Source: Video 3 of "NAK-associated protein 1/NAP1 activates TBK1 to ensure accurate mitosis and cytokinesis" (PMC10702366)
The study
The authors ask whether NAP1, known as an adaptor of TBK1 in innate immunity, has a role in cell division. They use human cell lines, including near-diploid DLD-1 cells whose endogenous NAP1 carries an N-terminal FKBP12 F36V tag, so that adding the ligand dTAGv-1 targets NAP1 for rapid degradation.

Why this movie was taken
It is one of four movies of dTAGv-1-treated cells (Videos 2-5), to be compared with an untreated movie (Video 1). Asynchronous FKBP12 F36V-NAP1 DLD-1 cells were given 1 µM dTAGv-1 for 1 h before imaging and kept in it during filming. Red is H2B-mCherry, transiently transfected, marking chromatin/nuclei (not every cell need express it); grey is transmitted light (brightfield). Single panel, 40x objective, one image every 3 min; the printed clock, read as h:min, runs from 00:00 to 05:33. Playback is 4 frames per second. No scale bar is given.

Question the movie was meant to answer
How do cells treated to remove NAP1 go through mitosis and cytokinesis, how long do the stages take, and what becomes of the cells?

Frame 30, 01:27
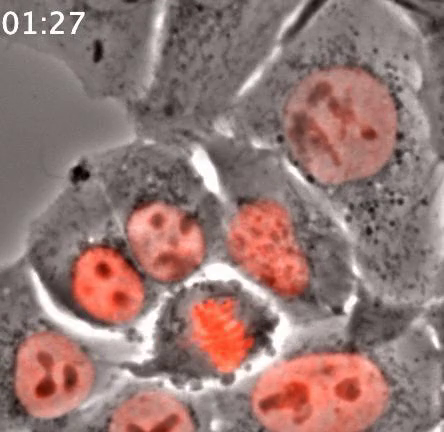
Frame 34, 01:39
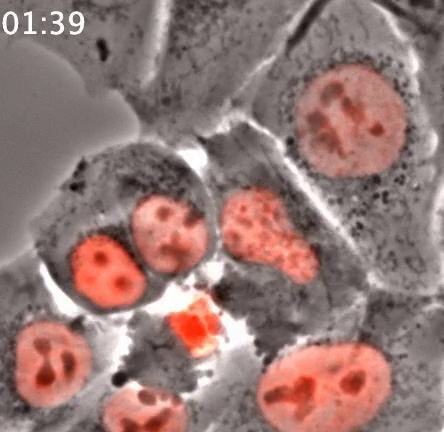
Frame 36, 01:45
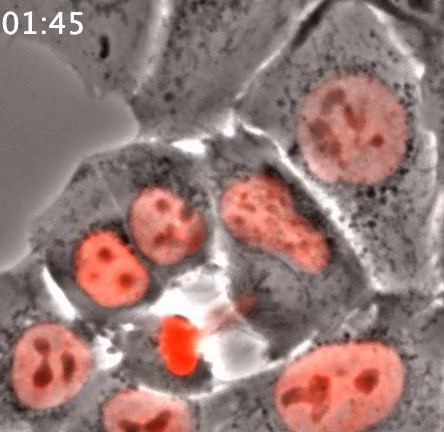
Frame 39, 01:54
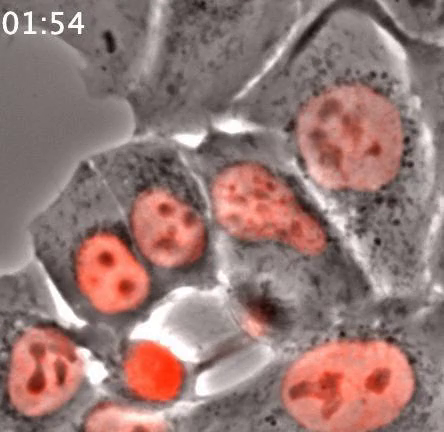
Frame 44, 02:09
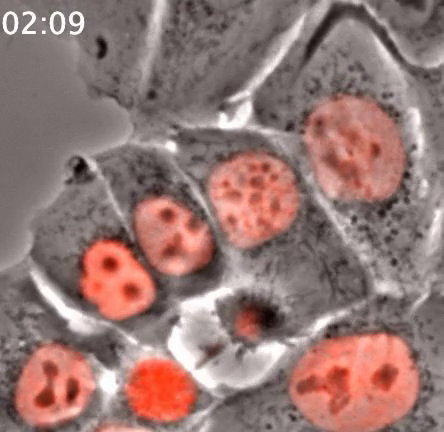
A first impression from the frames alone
The second cell's chromatin-poor lobe may join the non-sister first cell during furrowing. Seen: a bright border separates the two cells through 01:33. When the second cell cleaves at 01:36-01:39, its nearer lobe, with a small H2B patch and a dark radiating organelle focus, meets the first cell with no visible border, and none clearly forms later. Inference: earlier continuity is unlikely. The first cell decondensed its chromatin from 01:09, while the second kept condensed chromosomes until about 01:42. Established: nuclei in one cytoplasm usually synchronise mitotic state because Cdk1 and its regulators diffuse. This challenges the suggestion in note 10 of earlier shared cytoplasm and puts any opening at the cleavage itself. Such an event would pass chromosomes and probably a spindle pole to a neighbour. The cells may be former sisters with a reopened bridge. The plainer alternative is two thin cells overlapping without a phase-visible edge.

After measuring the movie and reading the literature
Dividing cell's lobe seems to join a neighbour
In one filmed division, a cell pinches unevenly in two, the half that received little DNA meets the cell next door, and the visible line between them vanishes for the rest of the film; this kind of imaging cannot show whether the two cells merged or merely overlap.

No membrane marker, z-stack or tracer exists for these films, so joining itself is untested. What follows rests on one event.

Two neighbouring dTAG-treated cells divide badly about half an hour apart. The first fails to split its chromatin, and by 01:24 it is flattening with one large nucleus. The second is still rounded and blebbing, ringed by a bright border. At 01:36 it cleaves. Nearly all the chromatin goes to the far half. The near half, with a small H2B patch and a dark organelle focus, runs up against the first cell, and within one or two frames the border between them is gone.

Measured from cytoplasm to cytoplasm, the border stood 59-83 grey levels above the local median in frames 28-32, fell to 0 at frame 33 and stayed at 4-24 at all 14 sampled frames from 34 to 104. The margin is narrow: a visible border at frame 8 scored only 25. A nucleus-to-nucleus version of the test failed to separate before from after. By eye no clear line re-forms, but faint curved lines surround the lobe in frames 45-56 and 80-86. They may be organelles, filaments or the edge of the lobe. The first reader's observation stands with that qualification.

The controls that could be run go against treating a missing line as joining. The same two cells show almost no border in frames 1-5 and a complete one at frame 7. In V4 a similar lobe looks continuous with its neighbour in frames 42-45 (22-46); the line then returns (39-64, then 110) and the small nucleus rejoins its own sister. In untreated V1 a daughter also meets a neighbour with little border, unresolved when the film ends. In the present film the line between the small nucleus and its large sister fades too.

Abruptness and duration favour joining, as does the late indentation of the large nucleus facing the lobe's organelles (inference). The chromosome-state argument excludes a wide channel before cleavage, not a narrow bridge. I put overlap or apposition at about 60%, joining at cleavage 25%, an older bridge 12%. A link to NAP1 loss is untested.

The paper scores unequal cytokinesis (24% of treated cytokinetic cells) but does not describe neighbour joining in the parts read. Nearest known is fusion of neighbouring cancer cells, spontaneous at 0.2-0.4% (PMC6721694); bridged sisters re-coalesce (PMC13047055). Searches 27, 35, 36 and 39 found nothing on joining a non-sister during furrowing.

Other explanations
1. Cytoplasmic joining of the lobe with cell 1 at cleavage, about 25% (1 candidate event; 0 of 1 in V4). For: an abrupt 3-min change, lasting, one outline. Against: phase invisibility shown in the same field, curved lines round the lobe, no tracer, no z-stack. H2B fading does not help: small nucleus 58 to 43 (frames 50-100), sister 119 to 83, and cell 1's nucleus falls too.

2. Earlier continuity, such as sisters with an unclosed or reopened bridge that widens at cleavage, about 12%. For: neighbours entering mitosis within about half an hour of each other, and thin strands between them in frames 22-24, which could equally be retraction fibres. Against: a full bright ring in frames 28-32, and chromosome states out of step. That argues against a wide channel, not a narrow bridge. Lineage is not filmed.

3. Cell 1 engulfing the lobe (cell-in-cell), about 3%. The curved lines fit weakly; no vacuole or degradation is seen.

4. Splice, drift or scaling artefact: below 1%.

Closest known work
PMC6721694 (passages opened), the nearest: MGC-803 and MCF-7 live imaging; neighbouring cell pairs fuse spontaneously at about 0.2% and 0.4%, and at 6.7% and 4.1% after heat shock, over about 124 and 47 min. Same: fusion of neighbouring cancer cells seen live. Left as new, if real: joining within one frame step, at the furrowing of one partner, of a chromatin-poor lobe to a cell that had left mitosis. The passages read do not describe this.
PMC13047055 (passages opened): daughters joined by chromatin bridges re-coalesce. Same: lobes rejoining after faulty segregation, as in V4. Differs: sister with sister.
PMC5505699 (search opening only): mitosis-driven entosis. Differs: whole-cell engulfment.
PMC10702366 (source, opened): unequal cytokinesis, no neighbour fusion. Searches 27, 35, 36 and 39 gave no paper on a daughter lobe joining a non-sister during cleavage; title and abstract search only.

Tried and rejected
Nucleus-to-nucleus border height: did not separate before from after, because nuclear edges count as border; repeated from cytoplasm to cytoplasm with new hand-placed seeds. Nuclear H2B level as a mixing test: all three nuclei fade, not informative. Averaging aligned frames to find a hidden membrane: arcs appear, but cannot be told from organelle or filament bundles. Shared mitotic timing as proof of separateness: excludes a wide channel only. First script failed on a missing module.

